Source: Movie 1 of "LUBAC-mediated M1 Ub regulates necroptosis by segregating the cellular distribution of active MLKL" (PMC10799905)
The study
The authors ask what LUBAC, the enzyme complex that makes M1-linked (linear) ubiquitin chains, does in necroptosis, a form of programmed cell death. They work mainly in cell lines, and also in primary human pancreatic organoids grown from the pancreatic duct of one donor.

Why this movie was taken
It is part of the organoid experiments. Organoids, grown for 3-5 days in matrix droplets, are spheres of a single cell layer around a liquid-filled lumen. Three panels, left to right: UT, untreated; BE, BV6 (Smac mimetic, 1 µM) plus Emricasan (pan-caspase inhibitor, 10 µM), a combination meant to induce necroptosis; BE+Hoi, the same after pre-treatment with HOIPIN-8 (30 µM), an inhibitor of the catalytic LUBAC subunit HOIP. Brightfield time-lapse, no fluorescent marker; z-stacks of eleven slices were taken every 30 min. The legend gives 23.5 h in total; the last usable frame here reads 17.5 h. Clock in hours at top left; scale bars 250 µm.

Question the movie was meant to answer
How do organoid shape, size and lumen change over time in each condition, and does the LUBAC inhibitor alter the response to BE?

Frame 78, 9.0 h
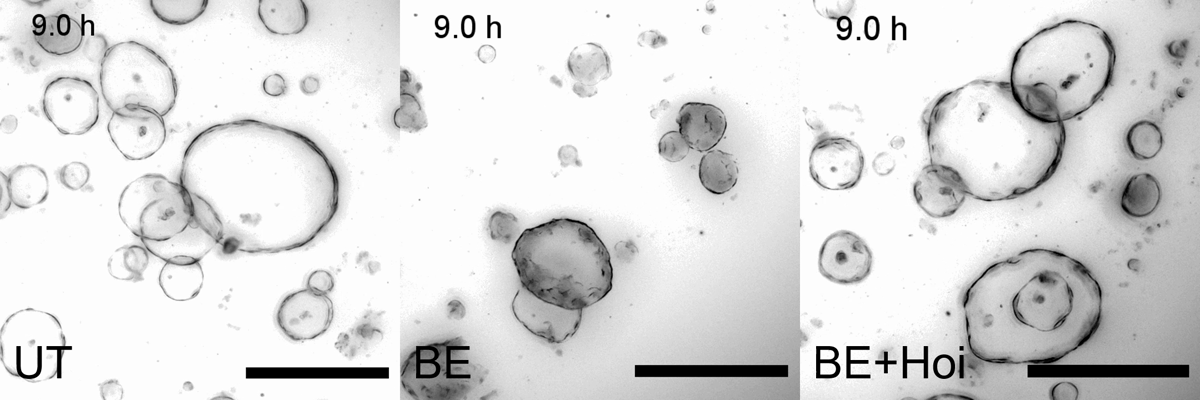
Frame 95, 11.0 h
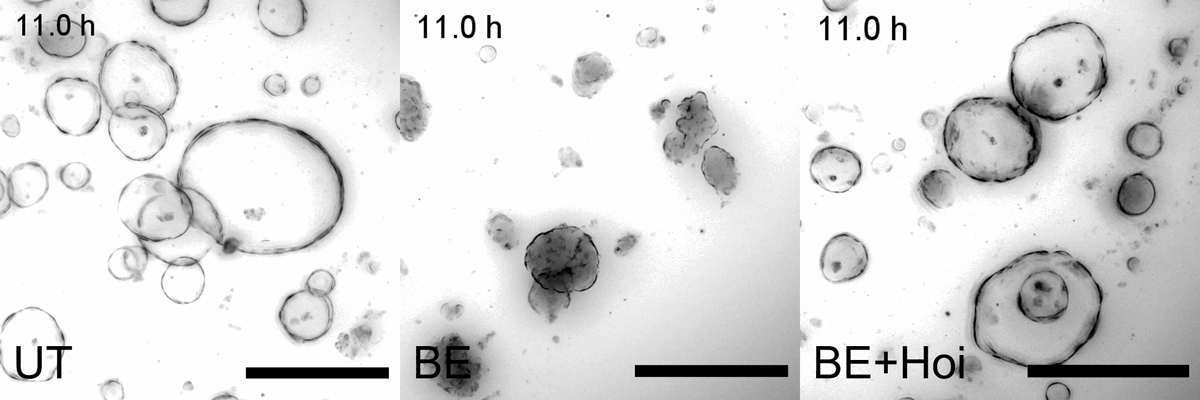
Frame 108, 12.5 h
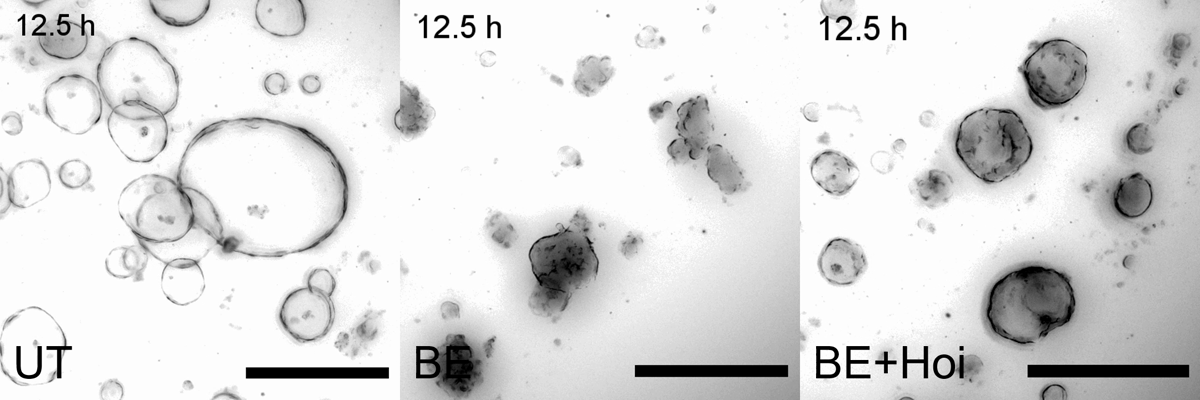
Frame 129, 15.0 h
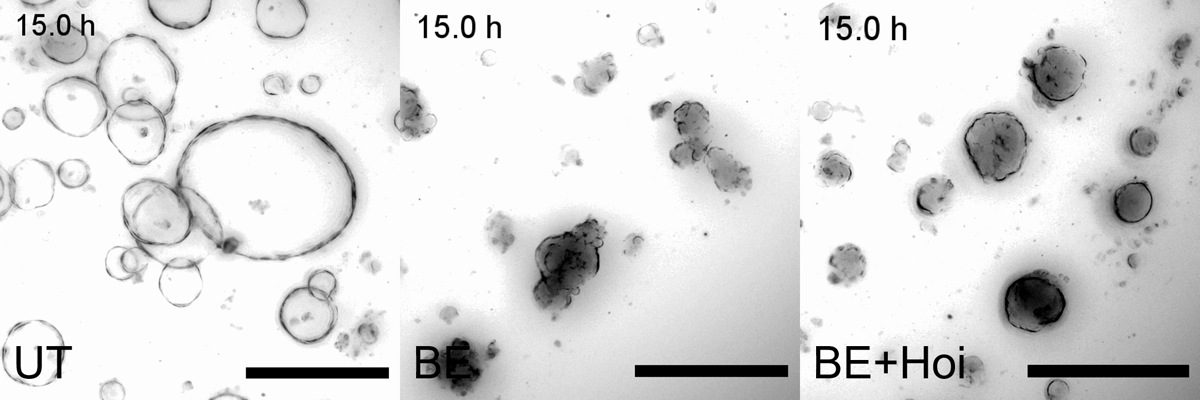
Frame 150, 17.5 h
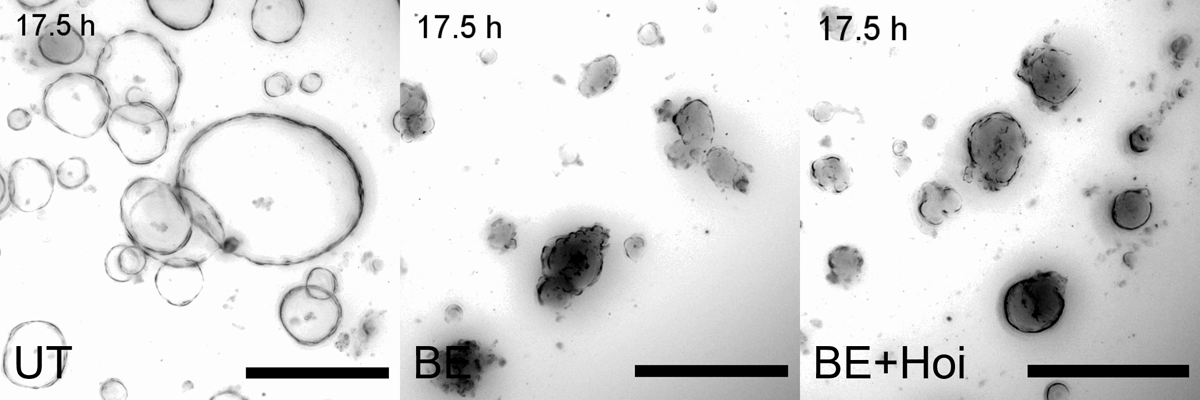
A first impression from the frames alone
After collapse, HOIPIN-8 shells stay cohesive longer than BE remnants at a similar lag. Seen: the BE cluster turns ragged within about 1-2 h of deflating, and the large BE remnant becomes lobed about 3 h after its steep drop. The central BE+Hoi shell collapses at 10.5-11 h but its wall opens only at about 15.5-16 h, and the lower one, collapsed by about 12.5 h, still has a mostly smooth rim at 17.5 h. A later start therefore may not explain all of the difference. Inference: HOIP activity could also affect loss of adhesion or the fraction of cells that lyse, so fewer cells may die per cyst. Size and wall thickness are confounders.

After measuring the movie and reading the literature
Inhibitor-treated collapsed organoids: only some stay intact longer
After collapsing, 2 of 5 measured organoids given the LUBAC inhibitor kept a smooth wall, against 0 of 4 without it in the same movie and 1 of 2 in a second uninhibited movie panel, so a separate effect of the inhibitor on cohesion is not shown.

The group claim fails first. When these pancreatic duct organoids are pushed into necroptosis they lose their lumen and then shed cells. The first reader proposed that HOIPIN-8 slows the second step as well as the first. Aligned to its own half-collapse, 2 of 5 measured HOIPIN-8 cysts stayed smooth, against 0 of 4 BE cysts and 1 of 2 Movie 2 cysts without the inhibitor (Fisher p about 0.5 by hand). The decisive tests, a death dye and junction stain at matched lag in many size-matched cysts, cannot be run on these data.

What is seen: the two shells named are broadly as described. The large BE cyst turned ragged 2-2.5 h after half-collapse; the central HOIPIN-8 shell showed at most slight roughening at 4 h, and the lower one none in 5 h of follow-up. Close-ups soften this. The lower shell has a rim gap at 12.5-14 h and sheds cells from 14.5 h; the central one has a protrusion by 13.5 h. First shedding therefore comes about 2-2.5 h after half-collapse in all three; its extent differs. An overlapping cyst exaggerates the lobing of the BE remnant.

Against a drug effect: the third large HOIPIN-8 cyst protrudes cells as it collapses, and the two small ones roughen within about 1 h, one of them only by the lower thresholds. A large cyst without HOIPIN-8 in Movie 2 stayed smooth for ten hours. Movie 2's HOIPIN-8 cysts had mostly not collapsed.

The cause is untested. The authors' 24 h stain of the same fields suggests that survival matters: the BE remnant is FDA-dark with PI-positive cells, the two smooth HOIPIN-8 shells are bright and the ragged third is dimmer. By eye 5 of 7 cysts fit. Two do not: the smooth birinapant shell is only faintly positive, and a broken small HOIPIN-8 cyst is clearly positive. Size is a serious rival, since 3 of 4 large cysts and 0 of 7 smaller ones stayed smooth. Nothing here tests adhesion.

Longer survival with HOIPIN-8 is the authors' own stated result. One point is worth noting: their text says the inhibitor prevented loss of luminal morphology, but for BE, Movie 1, Fig. 6A and Fig. S6A show the lumen lost in both arms, 2.5-3 h later with the inhibitor.

Verdict: a real difference between hand-picked cysts (two against one), not supported as a drug effect on cohesion.

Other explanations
1. Size/geometry plus selection: about 30%. For: 3 of 4 cysts of 95 µm or more stayed smooth (2 HOI, 1 BiE), 0 of 7 smaller ones in either arm at the middle threshold; the ragged HOI top was left out by the first reader. Against: BE big, the largest at 120 µm, turned ragged. Size and survival cannot be separated here.
2. HOIP activity itself promotes loss of adhesion or junctional spread of death: about 8%. For: in HT-29 cells MLKL accumulates with ZO-1 and adjacent cells die faster (PMC7305196); the source says LUBAC promotes MLKL membrane accumulation. Against: 3 of 5 HOIPIN-8 cysts fragment within about 1 h (small2 threshold-dependent); 1 of 2 BiE cysts is smooth without HOIPIN-8. Untested: no adhesion marker.
3. Imaging and follow-up: about 7% as main cause. HOI shells are followed 5-6.5 h against 8-9.5 h for BE; an overlapping cyst exaggerates BE big, and the dark halo hides the lower rim. Against: shed cells are plainly visible, and roughness at the same 3-5 h lag still differs for the two chosen shells. By 23.5 h the lower shell carries a cell mass.

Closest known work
Nearest: PMC10799905, the source (opened: passages and all organoid figures): same cysts, collapse delay, cells leaving collapsed BE organoids, survival with HOIPIN-8. Left as new: only the collapse-aligned comparison, which came out negative at group level.
PMC13226679 (opened, passages): same platform in breast-tumour organoids; HOIPIN-8 removed Birinapant+Emricasan morphology and reduced dead cells in responders. Other tissue; the passages read do not treat cohesion after collapse.
PMC7305196 (opened, passages): MLKL and tight-junction proteins at junctions, faster death of adjacent HT-29 cells. Possible mechanism; no organoid or LUBAC test in the passages read.
PMC9079111 (listing only, not opened): organoid permeability assay. A search on LUBAC/HOIP and adhesion gave no direct match; that is one search, not proof of absence.

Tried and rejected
Threshold-and-fill segmentation: halos and neighbours merged with cysts; replaced by ray tracing. Three roughness thresholds: HOI central, HOI small2, BiE big and BiE right change with threshold. Rim continuity: noisy, not used. Aligning HOIPIN-8 cysts in Movie 2: impossible, most uncollapsed. FDA per shell: by eye only, figure pixels were not available in the sandbox. The strong link 'smooth because alive' was weakened after two counterexamples.

